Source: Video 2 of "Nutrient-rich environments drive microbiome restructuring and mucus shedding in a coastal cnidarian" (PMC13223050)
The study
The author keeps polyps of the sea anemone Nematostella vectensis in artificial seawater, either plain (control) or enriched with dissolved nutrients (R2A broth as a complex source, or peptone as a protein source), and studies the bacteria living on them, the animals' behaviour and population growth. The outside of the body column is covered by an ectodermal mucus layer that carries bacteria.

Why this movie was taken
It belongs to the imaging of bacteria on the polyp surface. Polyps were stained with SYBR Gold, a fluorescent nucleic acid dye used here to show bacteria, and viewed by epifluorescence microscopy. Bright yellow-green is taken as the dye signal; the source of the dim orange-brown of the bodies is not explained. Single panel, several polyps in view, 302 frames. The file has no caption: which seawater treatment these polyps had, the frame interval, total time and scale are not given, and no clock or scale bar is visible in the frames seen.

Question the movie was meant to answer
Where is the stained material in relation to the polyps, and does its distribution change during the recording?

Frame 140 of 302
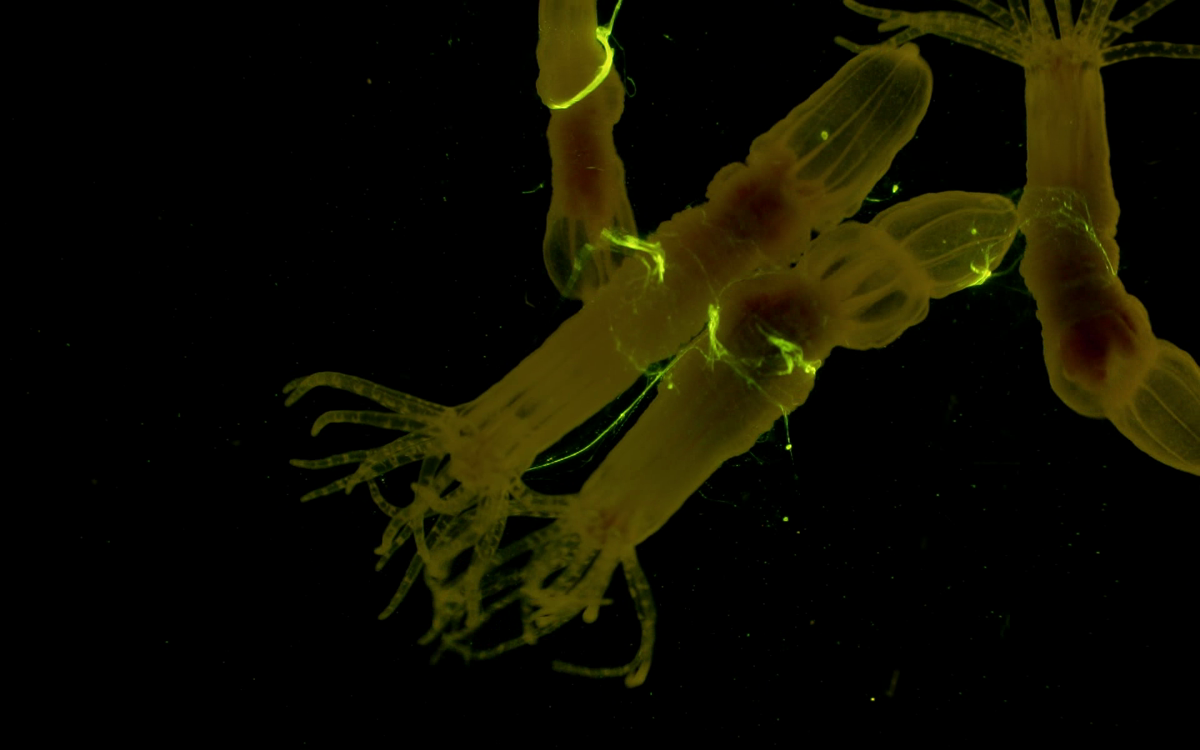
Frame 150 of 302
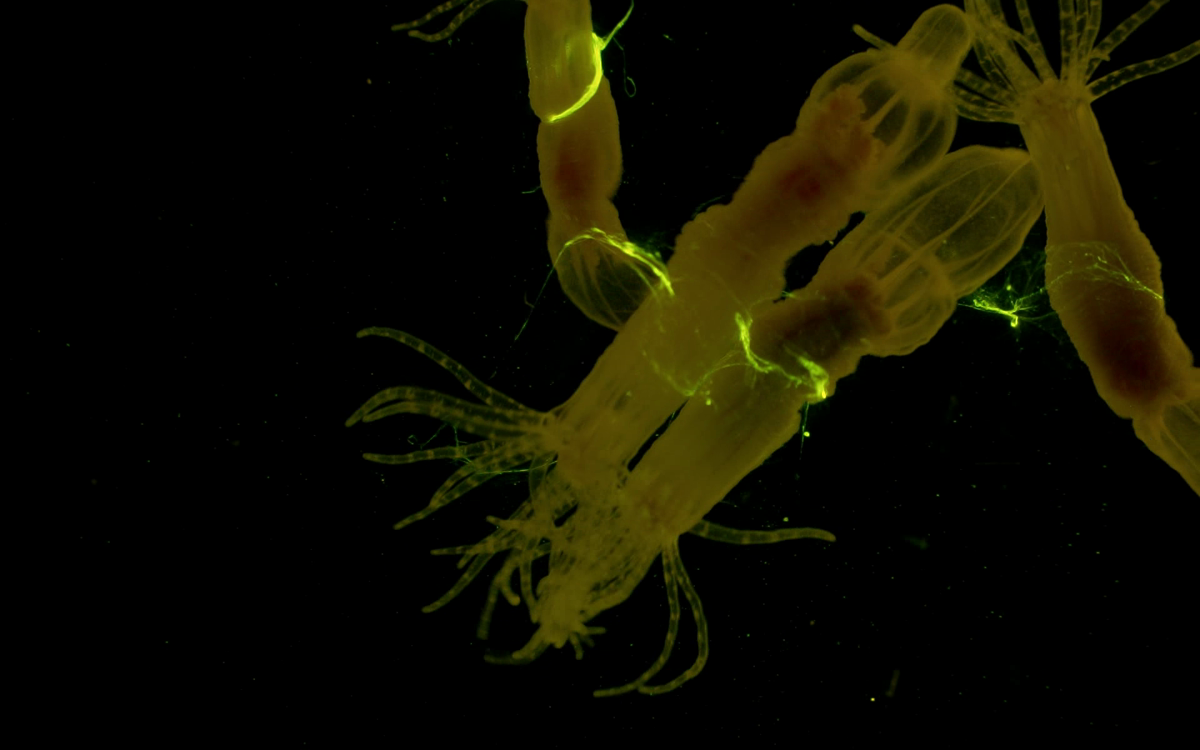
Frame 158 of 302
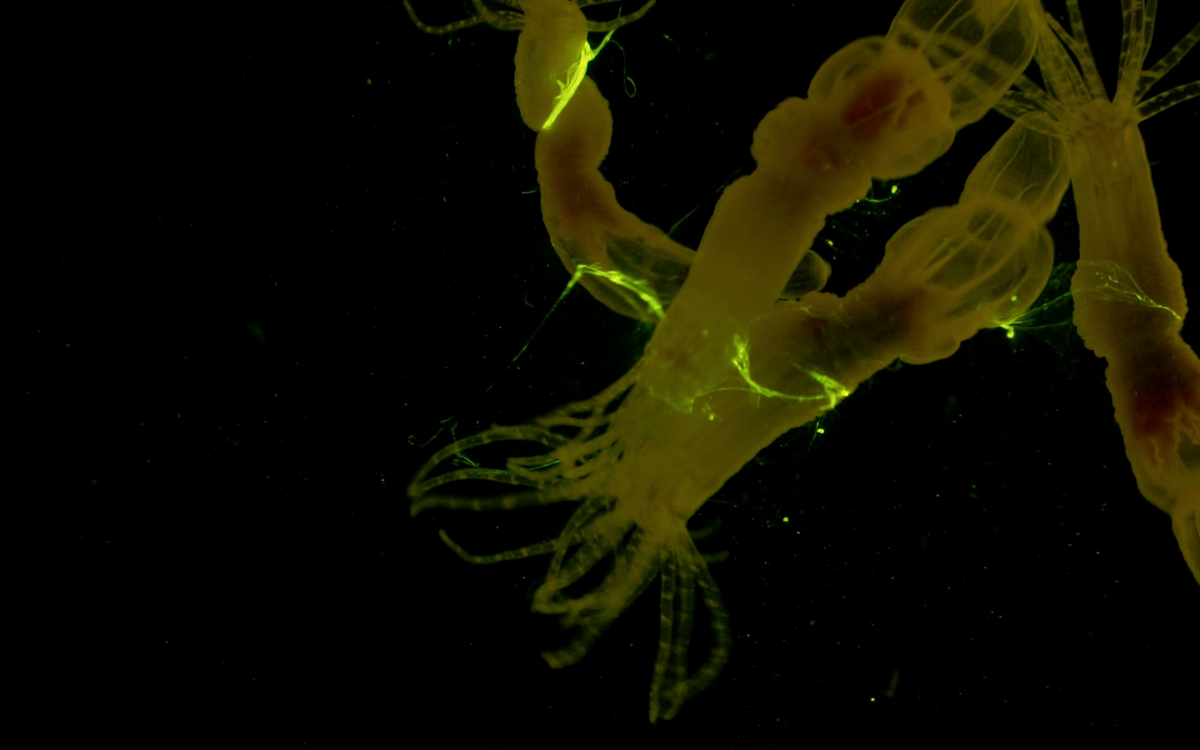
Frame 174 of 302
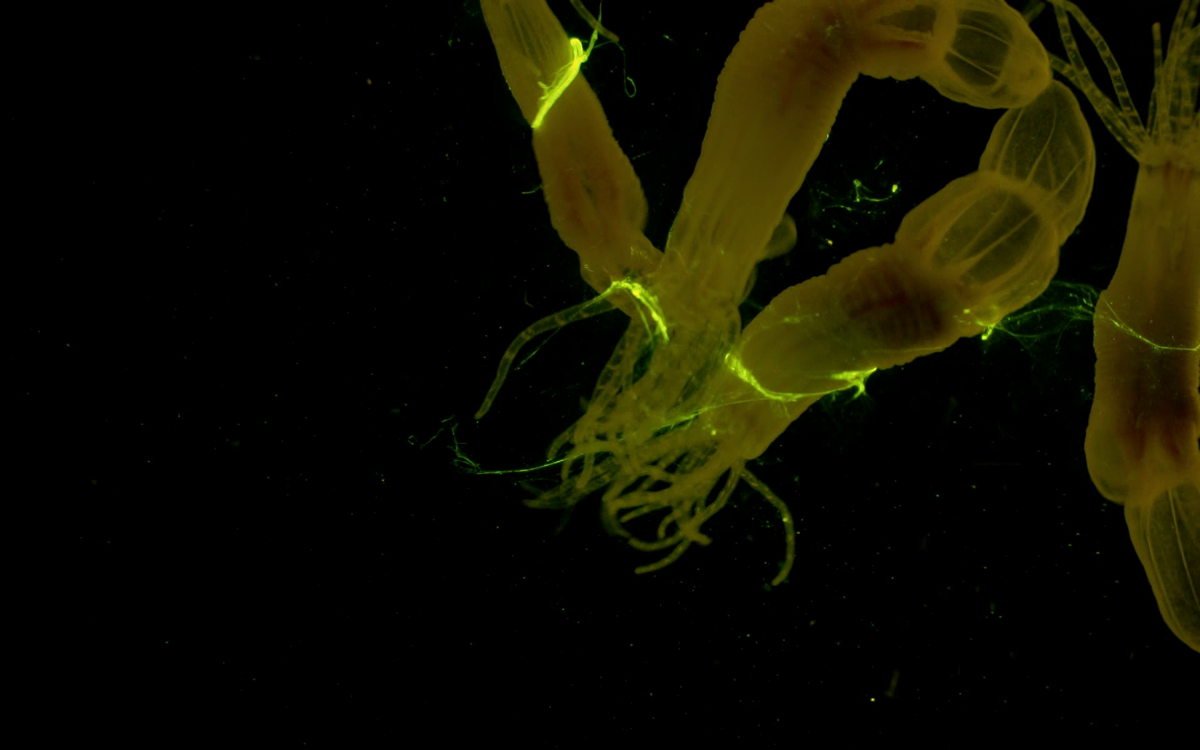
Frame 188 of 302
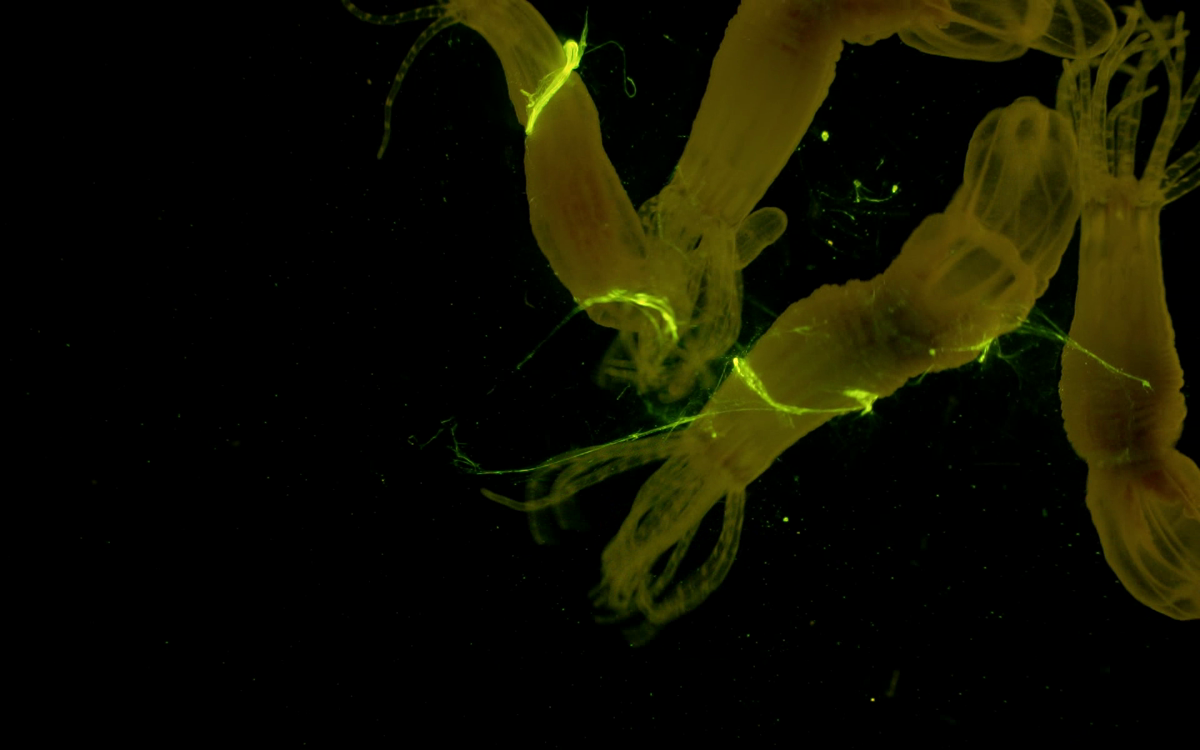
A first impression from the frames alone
Each polyp leaves or starts leaving its own stained band, and always toward the foot side. Seen: the lower-left polyp moves physa-first away from its loop (140-188), the uppermost withdraws through its belt (193-198), the right polyp draws its head out of a linking cord (203-225), and the neighbour draws its crown back through its band (280-302, incomplete). In each case the material ends on the oral side of the animal. Inference: foot-directed peristalsis plus oral retraction may act as a ratchet that strips mucus over the head. In sediment the same action could leave mucus behind as burrow lining, so this may be burrowing behaviour shown on a bare dish, not dedicated grooming.

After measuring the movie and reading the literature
Mucus rings usually leave anemones head-first
In 4 of the 5 completed exits that could be read in three movies, small sea anemones left a mucus ring at the head end, as the paper already reports, but in 1 of 5 the ring came off over the foot, so the exit is not always one way.

The universal claim fails first. Counting completed exits from a mucus ring that could be read, 4 of 5 are at the head (two in the main movie, two in Video 1) and 1 of 5 is at the foot (Video 3). Within the main movie only 2 of 4 polyps finish; the right polyp sheds a cord, leaving strands, and the middle polyp is still entangled at the end.

What is seen: the uppermost polyp folds its crown back through its belt at 194-197 and is free at 198. The belt stays within about 12 px of dish position while tissue beside it moves 16-18 px in the two fastest frames; the belt itself shifts about 9 px once, and wandered about 30 px over the longer record. The lower-left polyp withdraws its head by about 190. Unstained Video 1 shows one clear and one likely head exit.

In Video 3 the collar lies beside debris. From frame 651 the polyp pulls mouth-first; ring-to-mouth distance rises from about 335 to 516-550 px. Part of that may be stretching, and a stage shift falls at 641-651, so the decisive evidence is direct: at 887-891 the physa is clear and the ring lies at the foot end.

This bears on the proposed ratchet. Physa waves run footward, by eye, in one main-movie polyp and in Video 3, yet the Video 3 ring holds its place and later leaves over the foot. Footward waves alone therefore do not fix the exit pole. Waves at the exit itself could not be read, and an oral bias remains possible.

Untested: the cause. I favour snagging, in which a sticky ring becomes a near-fixed hoop and the animal leaves by the end that trails. Adhesion was not shown, belt fixity was measured in one exit, and the same belt was earlier carried by the animal. The foot exit could equally be an accident of debris. Burrow lining has no test here because there is no sediment, and grooming is not separable from burrowing.

The head exit is already printed: the paper describes mucus rolling into a ring and being shed at the oral end, and counts sheddings. Supplementary Figure S1 was read as caption only. I found no mention of the foot-end exit, and six searches found no other account of these rings. What remains is one exception in the paper's own Video 3.

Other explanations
(a) Reader's ratchet (footward peristalsis plus oral retraction strips mucus over the head), about 0.2 as a strict rule. For: 4 of 5 exits oral; waves run footward in one main-movie polyp. Against: in Video 3 waves also run footward at 421-469 while the ring holds its place, and it later exits over the foot. Caveat: waves and exit are about 200 frames apart; around 791-821 no travelling physa wave could be read, so the link at the moment of exit is untested. A mere oral bias from such waves is not excluded.
(b) Dedicated oral shedding as a host response (author), about 0.25, with Video 3 an entangled exception due to debris. For: 4 of 5 oral; more sheddings under nutrients (Fig 2F). Direction does not test purpose.
(c) Burrow lining shown on a bare dish: untested, no sediment in any movie.
(d) Stain artefact: Video 1 has rings without stain. Handling: no clean control movie, cannot tell.
(e) The Video 3 animal slips beside the ring rather than through it: physa appears inside the hoop at 697-731, glare limits certainty; the ring ends at the foot either way.

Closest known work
Nearest: PMC13223050 (source, opened): same rings and same oral exit. Left as new: only the single foot-end exit in its own Video 3, and the untested snagging account. PMC10264993 (opened by keyword): Nematostella is infaunal, lab stocks usually lack substrate, physal pinching and fission; no mucus rings in the passages read. PMC9923007, PMC12053456, PMC8683394: openings only, not about ring shedding. Six searches returned no other report of ring shedding or its pole; that is a limited, title-and-abstract search.

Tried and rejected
Ring-to-aboral-end distance in Video 3 was unusable: the transparent physa drops out of the mask and the sign flips at 761-891. First ring threshold mixed ring with glow. Top polyp's head off-frame before about 188. Close frames 791-821 of Video 3 sought for a travelling wave: none could be read. No kymograph made. No rates, as the frame interval is unknown.

